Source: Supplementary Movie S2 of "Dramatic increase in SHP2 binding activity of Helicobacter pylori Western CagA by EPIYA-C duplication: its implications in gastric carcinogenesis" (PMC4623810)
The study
CagA is a bacterial protein delivered into stomach epithelial cells, where its tyrosine-phosphorylated EPIYA-C segments are docking sites for SHP2. Western CagA carries a variable number of these segments. The authors make CagA versions with different numbers of EPIYA-C segments, measure their binding to SHP2, and examine the behaviour of human cells expressing them.

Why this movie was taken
It is one of three matched time-lapses of AGS human gastric epithelial cells: control vector, CagA with one EPIYA-C segment, and CagA with two. This one shows cells transiently transfected with HA-tagged CagA-ABC (one EPIYA-C segment). Single panel, differential interference contrast, greyscale, with no fluorescent marker, so transfected cells cannot be told from untransfected ones by a label. Filming began 12 h after transfection, one image every 3 min for 6 h (120 frames). No clock or scale bar is visible in the frames supplied.

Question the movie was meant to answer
How do the shape and position of cells given this form of CagA behave over 6 h, for comparison with the other two conditions?

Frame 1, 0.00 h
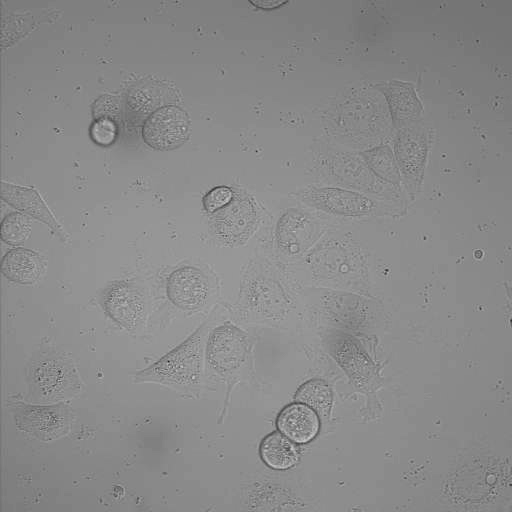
These are AGS cells, a human gastric adenocarcinoma line whose shape depends on actin-driven protrusion, actomyosin contraction and integrin adhesions to the substrate. From other work, CagA sits at the inner plasma membrane, where Src and Abl family kinases phosphorylate its EPIYA segments. Phosphorylated EPIYA-C engages the SH2 domains of SHP2 and relieves the phosphatase's autoinhibition. Active SHP2 then weakens focal adhesions, partly by dephosphorylating FAK, and helps drive the stretched, motile "hummingbird" shape. CagA also inhibits the polarity kinase PAR1b, which contributes. SHP2 has two SH2 domains, so a single EPIYA-C probably holds it less firmly than a pair would; this movie tests how much shape change and movement one segment supports.

Twelve hours after transfection, the cells are sparse and mixed in state. Many are flat and well spread, with granular centres and thin lamellae, and some abut in a loose island. Several are rounded and refractile, either weakly attached, entering division or dying; one frame cannot say which. One central cell extends a slender tail and its neighbour tapers to a point, suggesting polarity or incomplete retraction, but no cell is drawn out into an extreme hummingbird form. Untransfected AGS cells can also look like this, so these shapes cannot yet be credited to CagA.

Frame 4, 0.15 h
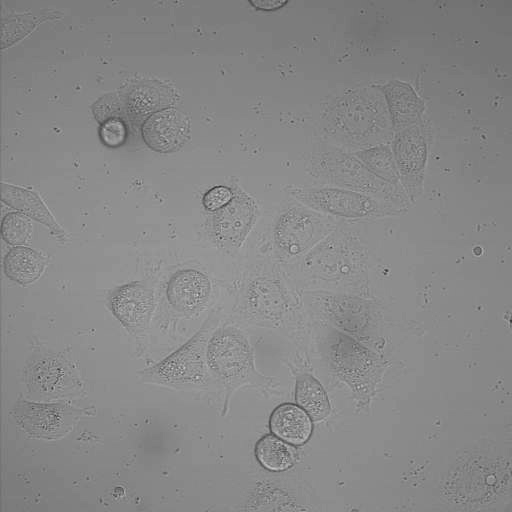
The cells are remodelling their edges faster than they move their bodies, as expected when actin polymerisation and adhesion turnover work over minutes while whole-cell translocation takes longer. The central tailed cell spreads a thin new lamella beside its tail, which shortens slightly, leaving a concave edge between them; cortical tension between two anchored points probably shapes that arc. The ragged cell on the lower side of the island broadens, while the domed cell touching the rounded pair becomes a compact oval with a narrow protrusion toward the island. This looks like polarisation, but it is too brief to call migration.

The rounded cells stay round, and none divides. The smallest shifts against its neighbours, which suggests weak attachment; a faint line across it could be a metaphase plate, but without a DNA marker that is a guess.

No cell becomes markedly elongated. Such edge dynamics are normal for AGS cells, so nothing yet points specifically to CagA–SHP2 signalling.

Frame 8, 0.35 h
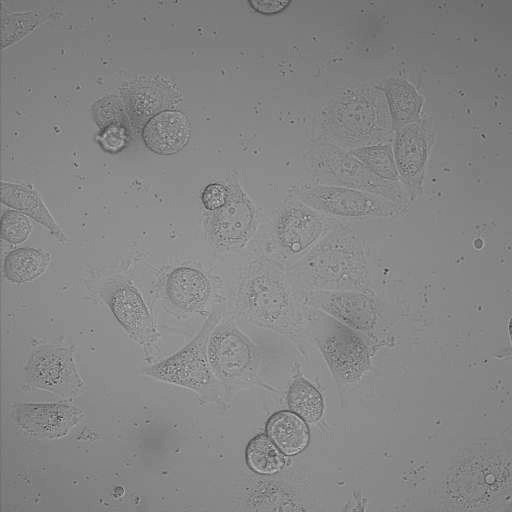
The cells are now resolving competing protrusions, keeping some and withdrawing others, as expected when actomyosin pulls on adhesions of unequal strength. The central cell loses its slender tail within about six minutes, while its process toward the compact oval cell persists as a thin strand. The ragged cell below the island gives up its earlier spread, drawing in its lower edge and leaving fine strands that are probably retraction fibres. The domed cell on the left of the central group narrows into a short spindle with thin margins at both ends; its body barely advances, so this is polarisation rather than clear migration.

The small round cell in the upper cluster develops irregular surface bulges. This blebbing suggests cortical instability, perhaps early death, and weakens the metaphase guess, though mitotic cells can bleb too. The rounded cell perched on a spread neighbour also becomes smaller and rounder.

The elongation remains modest, and its link to CagA is unproven.

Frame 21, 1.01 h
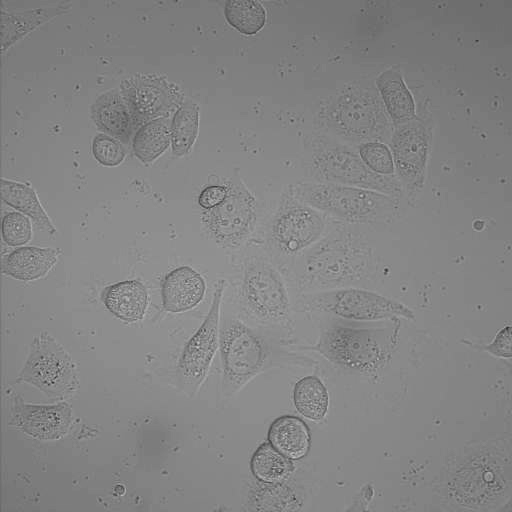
A rounded cell in the upper cluster completes mitosis. It cleaves into two adjacent daughters between about 0.45 and 0.55 h, and these flatten and elongate as they rebuild adhesions. At least this rounding was therefore mitotic, and the daughters' elongation is probably post-mitotic spreading rather than a CagA effect. Their small blebbing neighbour becomes a smooth, larger oval, which weakens my early-death suggestion.

The central triangular cell changes shape abruptly between 0.55 and 0.71 h: its outer corner lets go and the body snaps against its neighbour as a narrow spindle with a long upper process. Probably actomyosin tension overcame adhesion on that side, so this elongation comes from lateral retraction more than leading-edge advance. Conversely, the earlier spindle to its left re-spreads, then compacts, so its polarity was transient.

In the island, the two lower cells part and the upper one stretches to a tapered tip. SHP2-driven adhesion weakening could contribute, but transfection status remains unknown.

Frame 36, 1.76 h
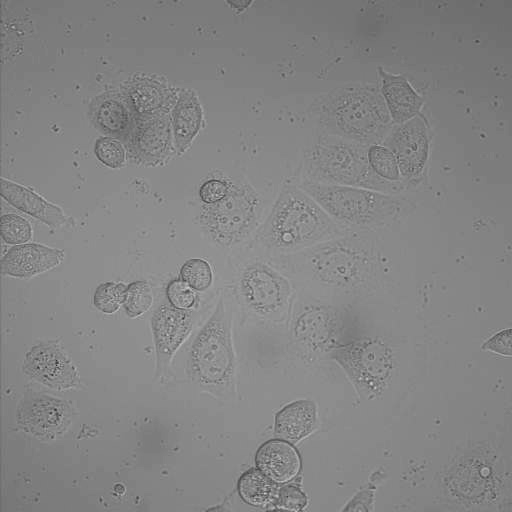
Two of the central cells go through mitosis, so their earlier compaction was probably mitotic rounding rather than failed polarisation, which corrects my reading of the former spindle. Both become spheres by about 1.1 h, with fine retraction fibres still tethering them. A band resembling a metaphase plate is clear in the right cell from about 1.46 h and at best faint in the left; the right cell cleaves between 1.56 and 1.61 h, the left between 1.61 and 1.66 h. Their close timing suggests they could be sisters. In the upper cluster, one presumed daughter flattens broadly while the other stays narrow, supporting post-mitotic respreading.

The long spindle cell loses its upper process by about 1.4 h and grows a lower one, while its neighbour withdraws a side process, narrows, then respreads within half an hour. The tapered island cell likewise draws in its tip and spreads. Adhesions and actomyosin tension thus reshape these cells reversibly; none sustains a hummingbird form. One EPIYA-C segment may give weak SHP2 signalling, but these cells may be untransfected.

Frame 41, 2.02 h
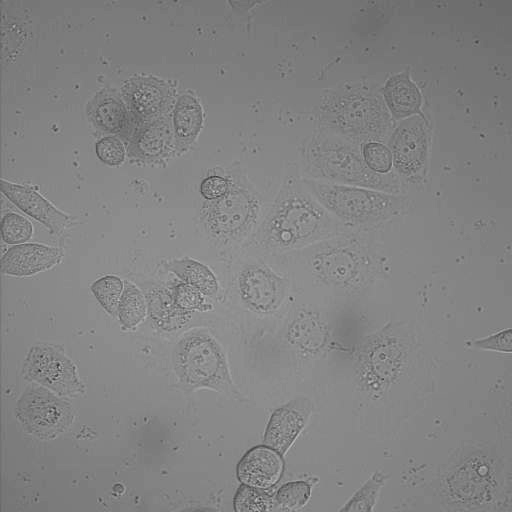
The newly divided cells are leaving mitosis, rebuilding adhesions as cortical tension falls. The left pair of daughters loses its spherical form and flattens into two tapered ovals side by side. In the right pair, the upper daughter becomes a crescent and fans out a thin margin, while the lower one stays bright and rounded longer, probably because it sits partly on a neighbour, then roughens and begins to flatten late.

That neighbour, formerly a long-tailed spindle, loses its tail within about three minutes and recoils against the daughters, then respreads broadly over the next ten. The cell beside it, the one that carried a slender tail at the start, withdraws its long upper process by about 1.9 h and becomes a broad polygon. Fast retraction followed by slower spreading fits adhesion failure under actomyosin tension, then actin-driven protrusion.

Some cells do lengthen, notably the one above the large rounded cells, which extends a lamella away from them. With transfection unmarked, this mixture cannot yet be assigned to one-segment CagA.

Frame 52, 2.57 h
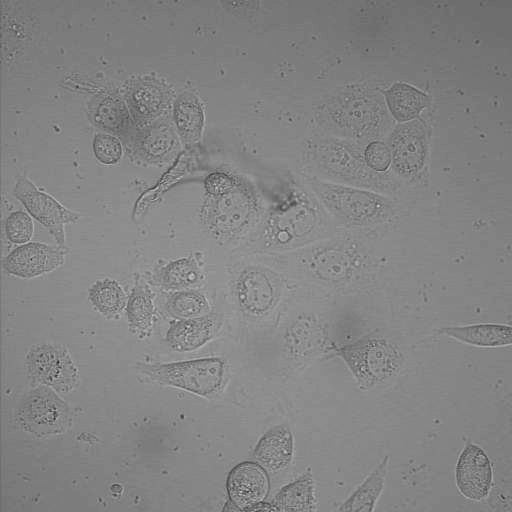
Several cells now polarise strongly, probably because adhesions hold at one end while actomyosin contraction clears the other. The broad polygonal cell below the recent daughters reverses its axis: it sends a process to its left by about 2.2 h, withdraws its opposite tail by about 2.4 h, and ends as a wedge with a long tail and a broad, thin-margined end. This is the most sustained elongation so far, resembling a moderate hummingbird shape, but half an hour is short and its CagA status is unknown.

The daughters meanwhile flatten and separate behind ragged, protrusive edges, continuing their recovery from mitosis. A widely spread cell at the lower right collapses to a smooth oval within about six minutes after 2.47 h. Its smooth, evenly domed outline fits mitotic rounding, in which adhesions come apart as cortical tension rises, but simple adhesion failure could look the same this early. The largest rounded cell has still not divided, making ordinary mitosis less likely.

The long strand crossing the cells drifts in from outside, so it is not a cell protrusion.

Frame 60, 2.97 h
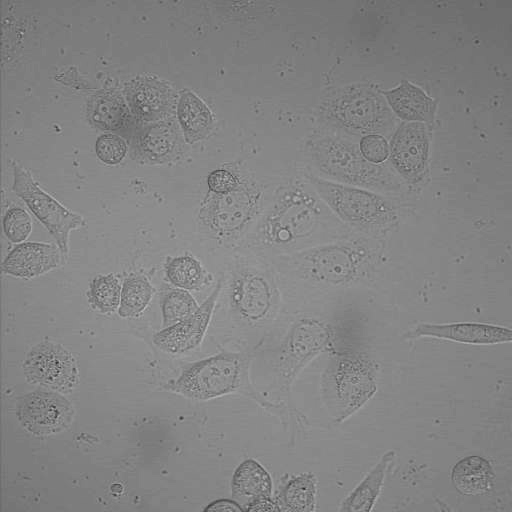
The cells keep converting brief spreading into elongation by releasing one side. The lowest cell of the central group fans a lamella toward its right-hand neighbour by about 2.82 h, then draws in its flanks within six minutes, leaving a tapered body with one long process; actomyosin contraction around surviving adhesions probably sculpts this. The wedge cell below does the reverse, spreading at its broad end and largely withdrawing its tail by 2.97 h, so that moderate hummingbird-like shape was transient too.

The spindle at the right edge is steadier: its tip gradually advances and ends forked, though its other end is out of view. It is the best hummingbird candidate here, with unknown CagA status.

The left-hand daughters, recently apart, meet along a broad interface. Other work shows AGS cells lack functional E-cadherin, so a mature adherens junction is unlikely. The collapsed cell at lower right becomes a sphere and by 2.97 h shows a band across its middle, probably a metaphase plate, so its collapse was probably mitotic rounding.

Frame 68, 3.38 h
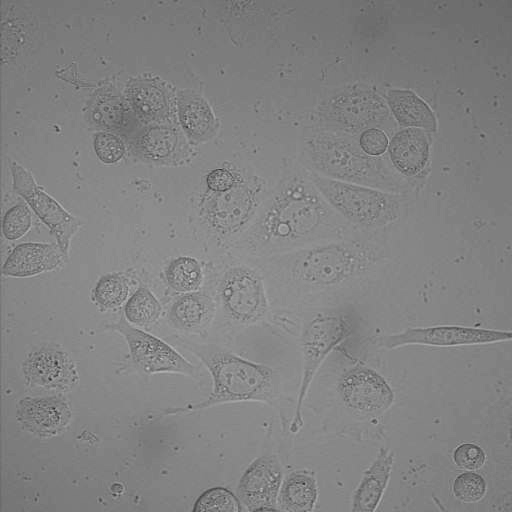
The collapsed cell at lower right divides between 3.13 and 3.18 h, leaving two round daughters. Its quick collapse at 2.5 h was therefore mitotic rounding, and it took about 0.6 h to go from rounding to cleavage.

The lowest cell of the central group keeps its long process until 3.13 h, then loses it by 3.18 h. Its body recoils into a compact polygon and restretches along a nearly opposite diagonal within twelve minutes, as expected when an anchor fails under actomyosin tension and protrusion restarts elsewhere. The wedge cell below also regrows a long leftward tail. To its right, a broad, thin cell draws in its flanks over about twenty minutes, leaving a long tail with a knobbed tip, probably a residual adhesion.

The right-edge spindle keeps its shape as its tip advances, so it remains the best hummingbird candidate. Elsewhere elongation is frequent but short-lived. That could fit weak one-segment SHP2 signalling, or ordinary AGS behaviour; only the matched movies can separate these.

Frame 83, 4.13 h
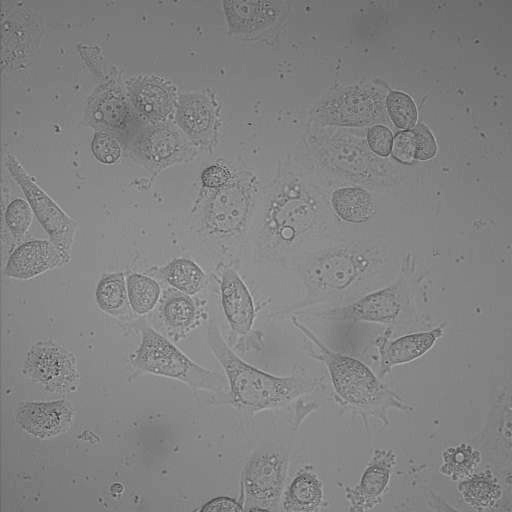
The right-edge spindle proves to be a migrating cell. It clears the edge by about 3.5 h, so both ends are visible, and its body advances toward the central group trailing a thin tail. It stays roughly three rounded-cell diameters long until 3.98 h; then its tail snaps in within three minutes and it ends as a compact oval with spiky remnants. Probably a rear adhesion that had held the tail out finally gave way under actomyosin tension. The lowest cell of the central group stays drawn out at both ends throughout, reaching three to four diameters, so elongation is not always brief. The knob-tailed cell pulls its tail in by 3.73 h, then fans a lamella to the upper right. Its lower neighbour first compacts, then extends a long process.

A bottom cell sends a long process upward by about 3.8 h and recoils after 4.03 h, apparently leaving a fragment near the wedge cell.

In the upper-right cluster, a rounded cell cleaves between 4.03 and 4.08 h. A spread cell below it rounds abruptly after 3.88 h, possibly entering mitosis. The lower-right daughters bleb heavily, upper first: post-mitotic cortical instability or early death.

Both long-lived spindles have unknown CagA status.

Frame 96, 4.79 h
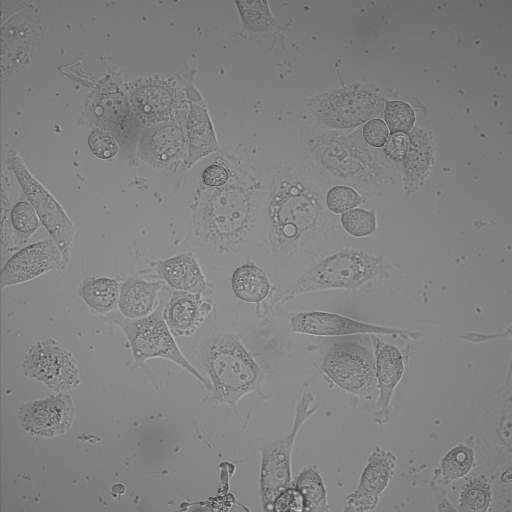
The spread cell below the upper-right cluster was indeed entering mitosis: it becomes a sphere by about 4.34 h and cleaves between 4.44 and 4.49 h, with brief blebbing as the daughters form. The central spindle also rounds up by 4.44 h, leaving retraction fibres, but has not divided. Of the lower-right daughters, the upper loses most of its blebs and smooths while the lower keeps a fringe of them, so post-mitotic cortical instability now fits the upper one better than early death.

In the upper-right cluster, one daughter flattens and spreads while the other stays small and round on top of it, so sisters re-adhere at different speeds.

The lowest cell of the central group keeps its long tail through this whole interval, about 1.4 h after it first drew it out, the most sustained elongation among the central cells. Around it, processes fail faster. The former knob-tailed cell reverses polarity, losing its left tail between 4.59 and 4.69 h and ending club-shaped with a long right process. Its lower neighbour loses its process in the same interval and broadens, while the wedge cell does so by 4.34 h. A bottom cell sends a long process upward from about 4.44 h. Adhesion release and renewed protrusion probably redistribute elongation among cells; without transfection labels, CagA's contribution remains unresolved.

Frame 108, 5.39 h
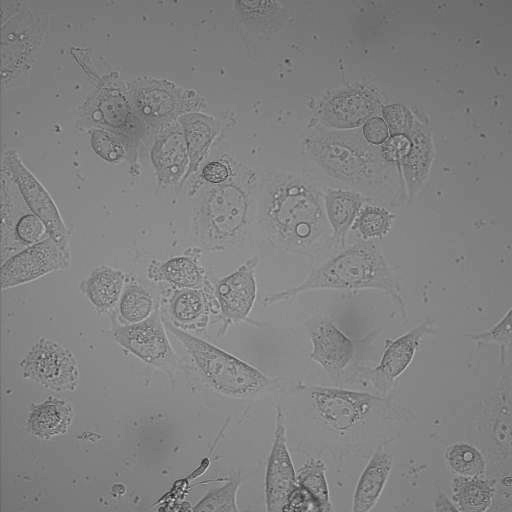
The central spindle that rounded up re-spreads without dividing, so its rounding was probably tension-driven detachment rather than mitosis, though a failed division cannot be excluded. It regains a pointed margin by 4.99 h. The daughters below the upper-right cluster rebuild adhesions: the upper becomes a tailed triangle, while the lower lags and stays spiky.

Elsewhere, long processes fail quickly once they let go. The lowest cell of the central group loses its long tail between 4.89 and 4.94 h, ending about an hour and a half of spindle form, and settles as a compact polygon. The club-shaped cell loses its right process and recoils into a compact polygon between 4.79 and 4.89 h, then its body travels back toward the lost process by about 5.2 h and spreads a ragged edge. A bottom cell recoils between 4.99 and 5.09 h, then regrows its upward process within about six minutes.

Meanwhile the wedge cell sends out a lower-right tail, draws it in, and ends strongly elongated. Adhesion failure under actomyosin tension, then renewed actin protrusion, still explains these cycles; no link to one-segment CagA can be made here.

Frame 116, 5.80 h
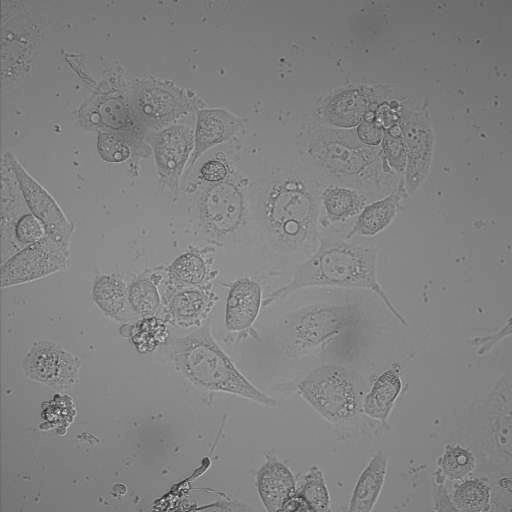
Three cells probably begin apoptosis, each within minutes. The lowest cell of the central group, long-tailed until about 4.9 h and now flat against the elongated wedge cell, becomes a shrunken cluster of blebs between 5.45 and 5.55 h; an isolated cell at lower left follows by about 5.60 h, and a smooth rounded cell in the upper-right cluster by 5.80 h. In other apoptotic cells, caspase-cleaved ROCK1 drives such actomyosin blebbing. Whole-cell shrinkage, with no recovery in the first two, distinguishes this from the earlier post-mitotic blebs. Transfection stress, illumination or CagA could contribute.

The elongated wedge cell loses its left extension around the time its neighbour collapses and broadens there, then draws a tail out at its lower right. A bottom cell drops its upward process by 5.45 h. The right-hand spindle, the cell that earlier migrated in from the right edge and shortened, lengthens again until 5.75 h, then recoils into an oval by 5.80 h, so one cell can repeat the cycle of stretching and adhesion failure. The compact polygon left of it respreads thinly, and the lagging, spiky daughter becomes a smooth spindle. CagA status remains unknown.

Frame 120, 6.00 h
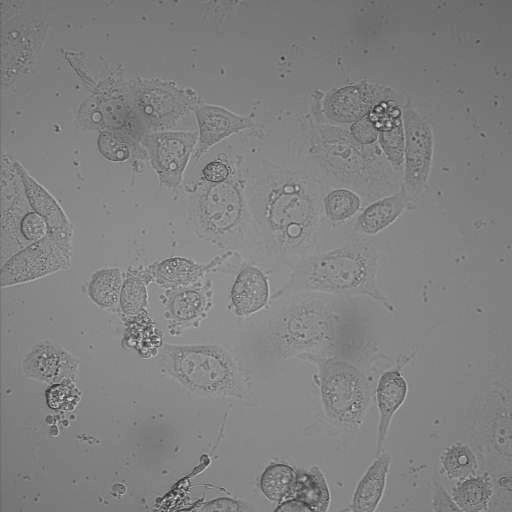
Apoptosis now looks more secure, because none of the three blebbing cells recovers. The lower-left cell sheds a group of round bodies by 5.90 h and leaves a compact remnant, as expected when actomyosin-driven blebs pinch off as apoptotic bodies; the upper-right cell stays a tight cluster of blebs.

Most surviving cells keep trading shapes. The elongated cell beside the other dying cell thins its tail, then loses it between 5.95 and 6.00 h and ends broad. The smooth oval above it stretches obliquely with a short tail by 5.95 h, then rounds off within three minutes. The recoiled right-hand spindle draws its body upward and becomes a teardrop with a long lower tail, so retraction around a surviving adhesion probably makes much of this elongation. A bottom cell rounds up, from detachment or mitotic entry.

One left-edge cell, pressed against its neighbours, has stayed elongated since at least 1.5 h, but no cell standing free of its neighbours has held a hummingbird form for more than about two hours. That fits weak one-segment SHP2 signalling or ordinary AGS behaviour; only the matched movies can separate these.

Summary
AGS cells set their shape by balancing actin-driven spreading, substrate adhesion and actomyosin tension. From other work, CagA–SHP2 signalling weakens focal adhesions and promotes the hummingbird shape. Here, cells repeatedly lengthened as one side let go, recoiled within minutes, then respread. Most elongations were brief, but some lasted. The central triangular cell narrowed to a spindle by 0.71 h and lost its long upper process by about 1.4 h; the same cell was drawn out again to three or four rounded-cell diameters from about 3.4 to 4.9 h. The right-edge spindle stayed long from about 2.2 to 3.98 h while it migrated in toward the central group, lost its tail within three minutes, and lengthened again until 5.75 h. That cell's advance was the clearest sustained displacement; most other bodies stayed near their neighbours, with short excursions and recoils.

Division caused much of the rounding. Clear cleavages came at about 0.5 h, 1.6 h (two cells, three minutes apart), 3.15 h, 4.05 h and 4.5 h, and most daughters flattened afterwards, often unevenly. One central cell rounded by 4.44 h and respread without dividing. Between 5.45 and 5.80 h, three cells collapsed into blebs, probably apoptosis, and had not recovered by 6.00 h. One was the formerly long-lived central spindle.

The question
The movie answers partly. It shows a dynamic, mixed population with frequent, moderate elongation, mostly short-lived but lasting about 1.5 to 2 h in two cells, and little displacement apart from the right-edge spindle (compare 1.01, 3.58, 4.38 and 6.00 h). A left-edge cell stays elongated from at least 1.5 to 6.00 h, but crowding may help hold it. In the matched control movie, most cells stay flat in a cohesive island, though one short spindle of just over two rounded-cell diameters persists there for all 6 h. In the two-segment movie, several cells are far longer, up to about five diameters, and some keep that form for hours. One-segment cells thus look intermediate: more restless than the control, less stretched than the two-segment cells. That fits weaker SHP2 signalling, but each condition is one field, the control is also more crowded, no label identifies expressing cells, and SHP2 binding is not seen.

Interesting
First, round vacuoles enlarge or appear in several cells. A large central cell starts with one and gains a ring around its nucleus by 2.97 h, and the upper-left cluster cells each show one by about 5 h. A control cell also grows a vacuole, so CagA is not required; macropinocytosis, swollen endosomes or transfection stress could explain it. The accumulation is fairly certain, the cause is not. Dextran uptake with Rab5 and LAMP1 markers, in labelled CagA and control cells, would test it.

Second, a small round cell remains on, or inside, a spread neighbour from 0.00 to 6.00 h. It could be a loosely attached cell or early entosis (one living cell entering another). The association is clear; engulfment is a guess. Confocal stacks with membrane and LAMP1 markers would decide.

Third, three separated cells begin blebbing within about 20 minutes, late in filming. One control cell also collapses into blebs at the very end, and blebbed clusters appear much earlier in the two-segment movie, so chance, phototoxicity or transfection stress need no CagA. Apoptosis is likely; a shared trigger is uncertain. A caspase-3 reporter, a CagA co-marker and lower-light controls would separate these.

